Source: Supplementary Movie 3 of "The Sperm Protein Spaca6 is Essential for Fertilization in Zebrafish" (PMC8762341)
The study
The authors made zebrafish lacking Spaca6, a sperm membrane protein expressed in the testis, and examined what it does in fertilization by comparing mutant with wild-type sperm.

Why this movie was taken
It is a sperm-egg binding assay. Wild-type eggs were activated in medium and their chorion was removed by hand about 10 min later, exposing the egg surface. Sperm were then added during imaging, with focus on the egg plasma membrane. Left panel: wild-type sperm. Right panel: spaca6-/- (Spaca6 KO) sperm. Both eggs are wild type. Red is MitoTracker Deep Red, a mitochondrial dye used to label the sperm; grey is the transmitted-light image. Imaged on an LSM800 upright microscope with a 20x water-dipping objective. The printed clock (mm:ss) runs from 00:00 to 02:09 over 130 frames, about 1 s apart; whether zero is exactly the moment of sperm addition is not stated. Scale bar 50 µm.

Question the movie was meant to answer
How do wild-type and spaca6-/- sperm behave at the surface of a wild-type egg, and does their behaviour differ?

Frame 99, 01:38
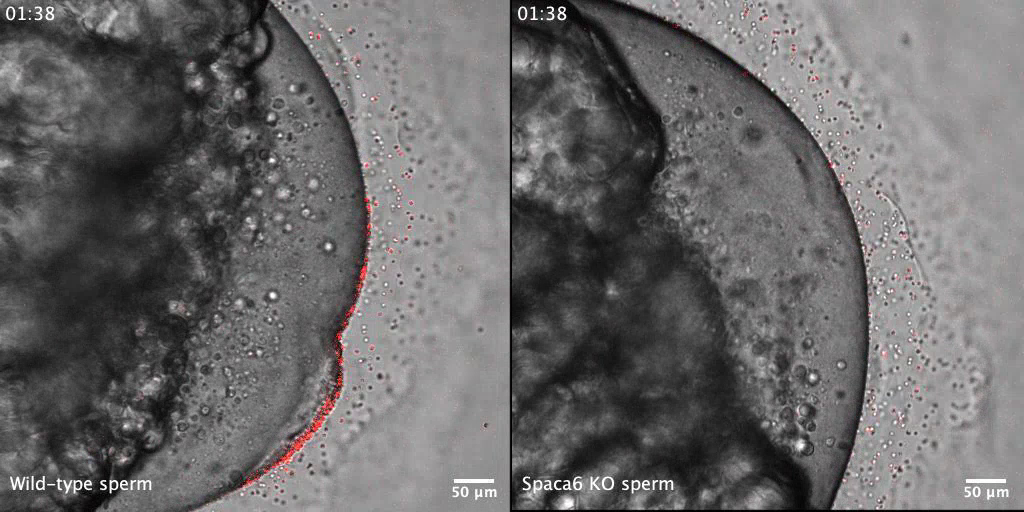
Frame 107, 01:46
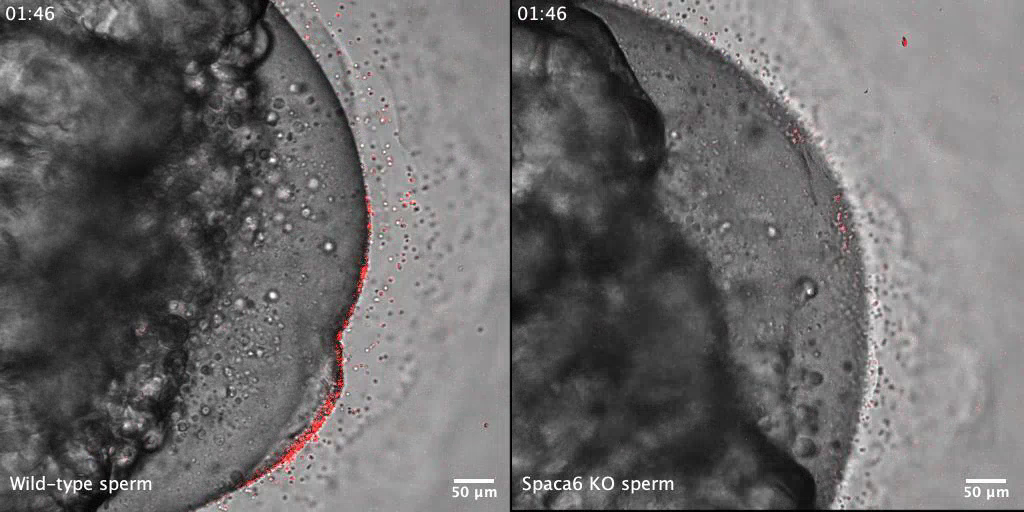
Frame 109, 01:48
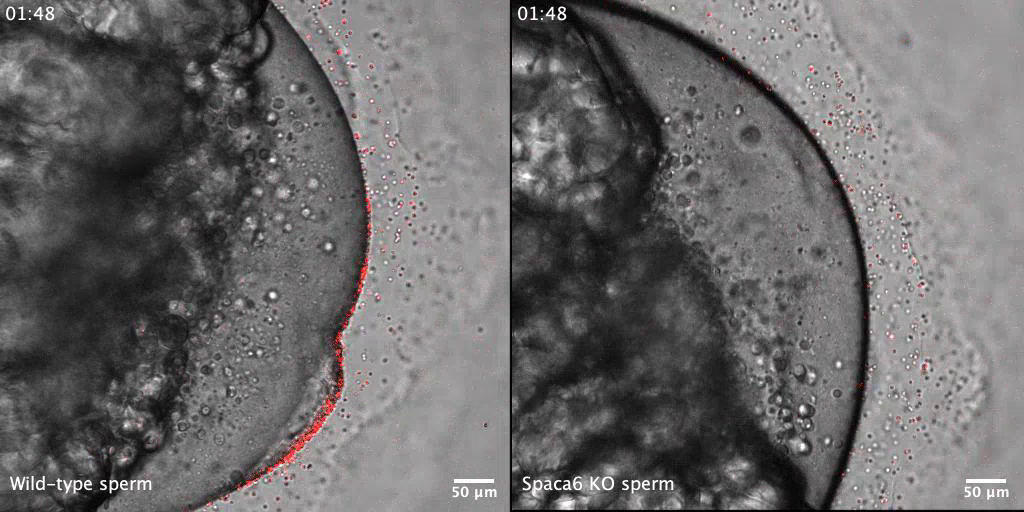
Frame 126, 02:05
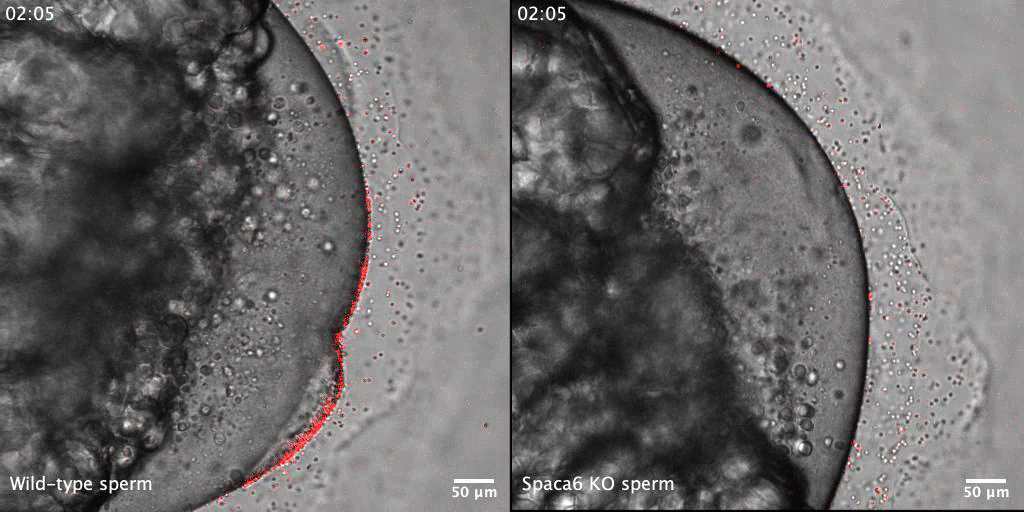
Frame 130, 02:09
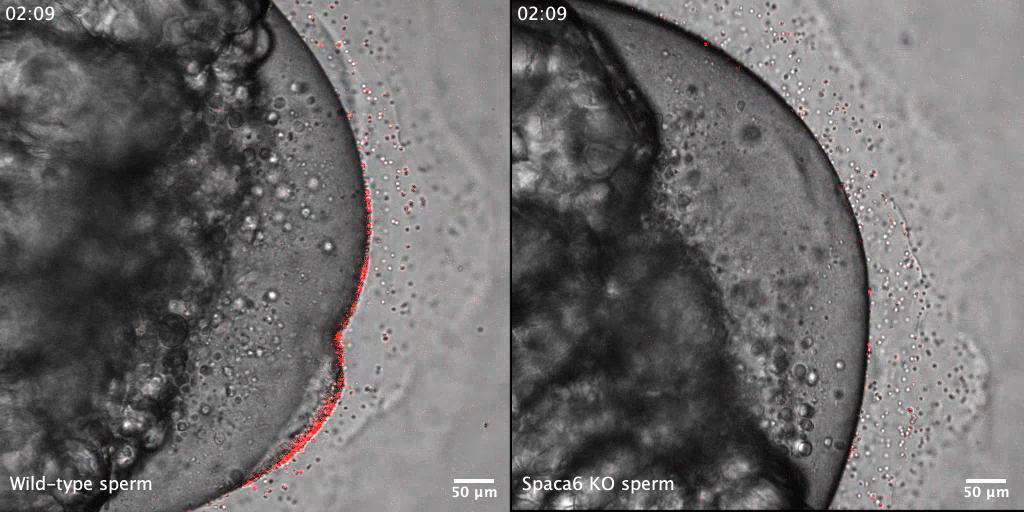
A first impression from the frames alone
A similar slow slide along the egg surface appears with and without Spaca6. Seen: one wild-type sperm leaves the margin of the bound zone and travels some 35 µm along the sparsely bound membrane in about 9 s. A spaca6-/- contact separates from another and travels roughly 30 µm in about 7 s, then slows while staying on the membrane. Both tracks come out near 4 µm/s, while cells in the wild-type layer do not slide. Inference: there may be a loosely held, mobile state before firm adhesion that does not need Spaca6. Wild-type sperm would show it where the membrane is poorly receptive, and mutants would rarely get past it. The match rests on one track per genotype and may be chance or ordinary surface drag.

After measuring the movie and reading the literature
Slow slide on egg, similar creep beside it
One normal sperm and one sperm lacking Spaca6 each slide slowly along the egg surface and slow to a near stop, but a mutant sperm signal seen nearby crept about as slowly roughly 20 µm outside the egg edge before touching it, so slow sliding alone does not show a special binding step.

The tests that would settle this could not be run: this movie has no sub-second imaging of the flagellum, no immotile sperm or beads, no bouncer-/- egg, and the paper has no second bare-egg movie. All claims concern one slide in one egg per genotype.

Both slides are real. Each is an unbroken curve on a kymograph of the egg edge. The wild-type sperm moves about 30 µm in 7 s, backs up slightly and is lost at frame 101; the spaca6-/- one moves about 38 µm in 10 s and stops. A second mutant contact creeps the other way from the same place at about 1 µm/s. The matching 4 µm/s is an average over slowing motion. Where either slider came from is unclear.

The inferred loose, mobile state before adhesion is not supported. One mutant signal, followed from frame 95, averages 4.8 µm/s while about 20 µm outside the egg edge, along a ridge already there in frame 1, and reaches the membrane by frame 117. Slow creep at this speed therefore does not by itself indicate hold by the focused oolemma. Limits: it is one case with uneven steps and weak links at frames 94 and 107-110, and it runs most directly into the slow neighbouring contact, not clearly into the slider.

Counts cut both ways. Automatic slides on the membrane (3 wild-type, 7 mutant) lie within the shuffled range, and so do those off it (14 and 6); neither mobile adhesion nor general off-membrane creep is shown as a class. Against my reading, mutant contacts of at least 8 frames number 9 on the membrane, more than the shuffled maximum of 7 and than the 1-2 in each off-membrane strip. Mutant sperm do linger at the surface, which leaves loose attachment possible; lingering is not sliding.

My preferred cause, weakly beating sperm creeping along a surface, is inferred at about even odds. It fits the late timing of both slides, the paper's remark that imaging ran until sperm stopped moving, and brief peak motility in freshwater fish. Drift, a separating clump and successive visitors remain.

The paper scores only sperm fixed for 2 min (Fig. 4) and says mutants show no prolonged transient interaction. A few 10-16 s contacts here qualify that wording, not its conclusion. The supplement adds no binding data. The nearest known case is mouse sperm sliding over the fertilized oocyte without adhering.

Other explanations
1) A Spaca6-independent, mobile, loose adhesion (about 18%). For: 9 KO membrane contacts of 8 frames or more, against 3.2 shuffled and 1-2 per off-membrane strip; the KO pair stays 10-15 s. Against: 1 slide per genotype; membrane slide counts lie within the shuffled range; similar speed seen off the membrane; the WT cell was lost without firm binding.
2) Passive drift or local flow (about 14%). For: slow straight off-membrane streaks by eye. Against: two KO contacts leave one point in opposite directions; slowing to a stop. No flow vector could be measured.
3) A clump or pair coming apart (about 10%). For: enlarged bright contact at frames 115-117 and two spots at 118. Does not explain WT.
4) Successive visitors (about 8%). Against: small, steadily shrinking steps. At 1 fps it cannot be fully excluded.

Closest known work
Nearest opened: PMC12894720 (passages read). Mouse sperm entering fertilized oocytes slide over the oolemma without adhering. Same: sliding without firm adhesion. Differs: mouse, inside the zona, no Spaca6 test. Left as new: only two single-cell slides on bare zebrafish eggs, with and without Spaca6.
PMC8989947 (opened): same assay with dcst2-/- zebrafish sperm, loss of stable binding; no slide in the passages read.
PMC8762341 (opened): the source.
PMC4876399 (abstract only): bull sperm follow walls and corners of microchannels.
PMC10386169 (opened): peak motility of many freshwater fish sperm lasts 5-20 s.

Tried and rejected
Automatic slide counts: at the shuffled level both on and off the membrane, so they support neither the mobile state nor a general off-membrane creep. Transmitted-light correlation for flow: peaks too weak for a drift vector, and late persistence did not rise everywhere. Back-tracking the WT slider: fell onto bound cells. Back-tracking a straight off-membrane streak in the WT panel: the tracker wandered, so the streak is by eye only. My first reading, that the KO slider itself had been followed off the membrane, was withdrawn: the followed signal fits the neighbouring downward contact better. Edge drift and frame splices do not make the slides; the focus excursion at 107-110 interrupts only the KO approach.

